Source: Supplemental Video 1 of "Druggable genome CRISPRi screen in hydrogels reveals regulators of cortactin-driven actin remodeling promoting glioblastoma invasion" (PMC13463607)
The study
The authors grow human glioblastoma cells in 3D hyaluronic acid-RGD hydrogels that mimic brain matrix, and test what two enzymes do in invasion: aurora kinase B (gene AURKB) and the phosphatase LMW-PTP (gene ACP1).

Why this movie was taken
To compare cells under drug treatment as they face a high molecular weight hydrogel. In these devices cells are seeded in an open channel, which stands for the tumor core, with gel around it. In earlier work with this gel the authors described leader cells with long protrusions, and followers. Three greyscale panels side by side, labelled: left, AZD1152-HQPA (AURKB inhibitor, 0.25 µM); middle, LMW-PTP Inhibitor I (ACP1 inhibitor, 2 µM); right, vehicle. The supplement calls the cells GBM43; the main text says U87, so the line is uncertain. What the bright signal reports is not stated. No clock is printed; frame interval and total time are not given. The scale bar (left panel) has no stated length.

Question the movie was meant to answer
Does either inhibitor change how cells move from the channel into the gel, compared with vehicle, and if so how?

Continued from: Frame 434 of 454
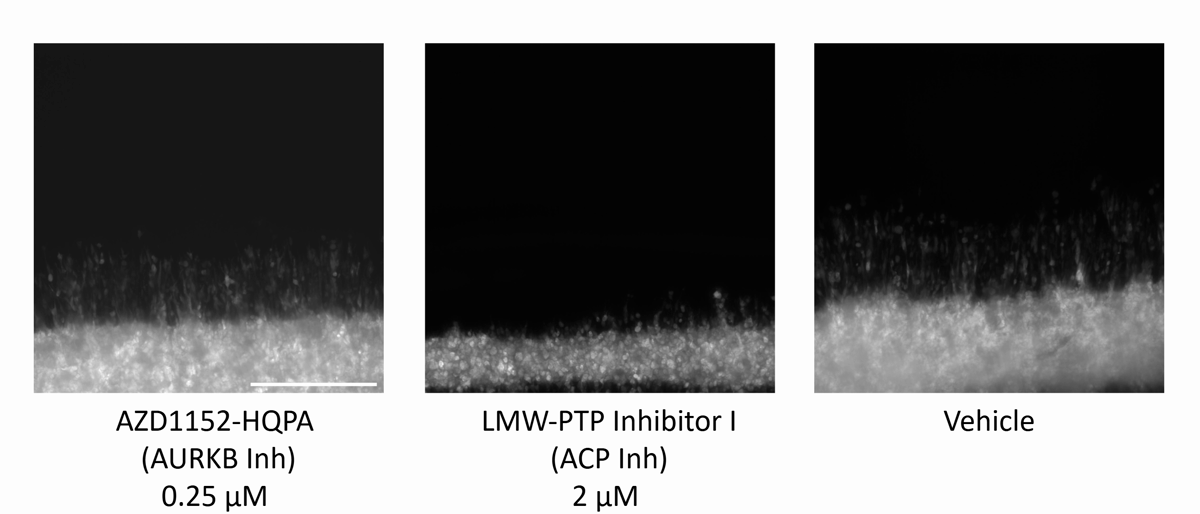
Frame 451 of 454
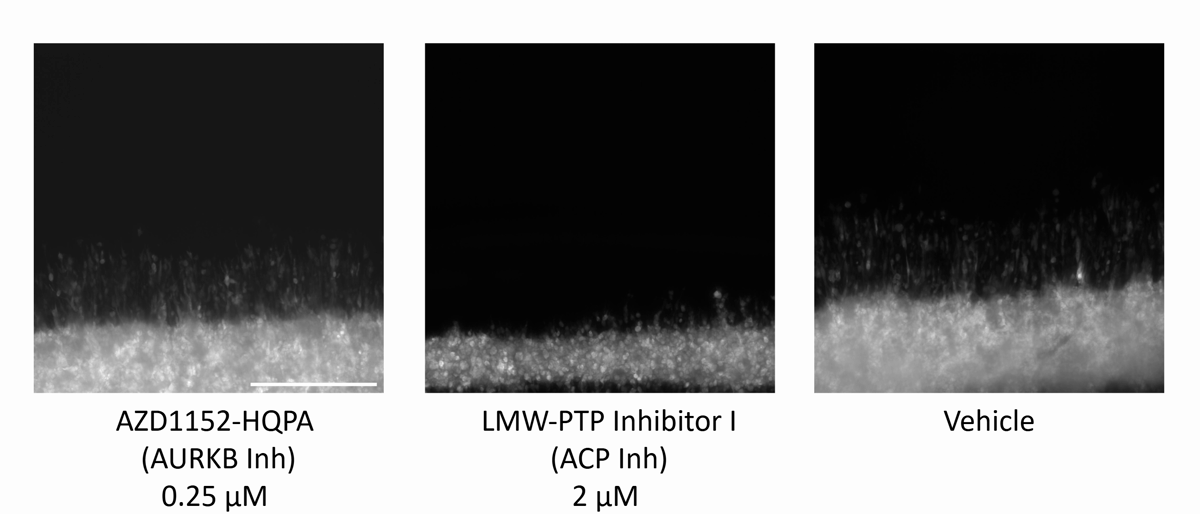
The bright vehicle cell tightens instead of stepping forward again. It becomes shorter, more compact and brighter, keeping its place clear of the interface and just behind the slender cell ahead. Actomyosin may be drawing its body in while its adhesions hold, as part of the next cycle, or it may be rounding up; a small focus change could look the same.

The outermost vehicle cells edge slightly deeper while the crease and interface move less, which favours crawling over shared drift, though the gain is small. The AURKB-inhibited front gains about the same, and its lone leader stays well ahead of the drawn-out band. The ACP1-inhibited outgrowths stay short.

Near the movie's end, the shallow ACP1-inhibited invasion is consistent with weakened entry or migration, while AURKB-inhibited cells remain polarised and have added nearly as much depth as vehicle once each is measured from its own interface. Unequal starting fronts still prevent attributing these differences firmly to the drugs.

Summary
Glioblastoma cells leave a packed channel by extending processes into hyaluronic acid-RGD gel, then, as known from other work, gripping through CD44 and integrins, contracting and releasing the rear. Invasion was already under way at frame 1 under vehicle and AURKB inhibition, and shallow under ACP1 inhibition. All cultures slid sideways at first, and the vehicle culture sheared abruptly near frame 185 and crept toward the gel throughout; about half of its apparent advance was this movement of the mass. Measured from their own interfaces, the vehicle and AURKB-inhibited bands each deepened by about three tenths of their starting depth. Under AURKB inhibition one cell drew ahead from about frame 181 and was several cell widths clear of its neighbours by 434. Under vehicle, leading cells changed rank and one trailed a file of small rounded cells. A bright vehicle spindle lengthened its process by 134; the process swelled by 374 and separated as a slender body, with a second bright body stepping into the gel behind it by 434. ACP1-inhibited outgrowths persisted with almost no advance.

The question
Partly answered. ACP1-inhibited cells show the clearest difference: frames 1, 134, 245, 314 and 451 show few, short outgrowths that hardly advance, while the other two bands deepen. AURKB inhibition leaves cells able to polarise, invade and produce a separated leader; its net gain nearly equals vehicle's, and vehicle's larger apparent advance is mostly explained by its moving mass. The movie therefore suggests reduced entry or advance under ACP1 inhibition and little change in invasion under AURKB inhibition, without showing whether extension, traction or release fails when ACP1 is inhibited. Unequal starting fronts, unknown timing and a single field per condition prevent attributing the differences securely to the drugs.

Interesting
1. The vehicle channel mass moves toward the gel, while the inhibited masses hardly do. Its invaders shift about twice as far sideways as the mass in the jump near frame 185, which then relaxes over a few images, so the gel or mass deforms; stage movement alone does not explain it. Whether cell pulling, proliferation or handling supplies the strain is unknown. Beads in the gel and fixed landmarks, with EdU labelling and myosin inhibition, would separate these.

2. ACP1-inhibited outgrowths neither advance nor collapse. Adhesions may be too stable, or traction too weak. In a breast cancer line, LMW-PTP knockdown lowered RhoA activation yet increased migration without changing invasion (PMC3785452), so the effect probably depends on cell and matrix. Persistence is fairly certain, its mechanism not; cell viability should also be checked. Paxillin turnover imaging, traction microscopy, drug washout and ACP1 knockdown would test it.

3. The vehicle spindle extends its process long before a body moves into it, and a second body then follows. Nuclear passage or rear release may be the slow step. Moderate confidence in the sequence, low in cell identity, because cells overlap. Confocal tracking of nucleus, actin and adhesions, with varied mesh density, would test it.

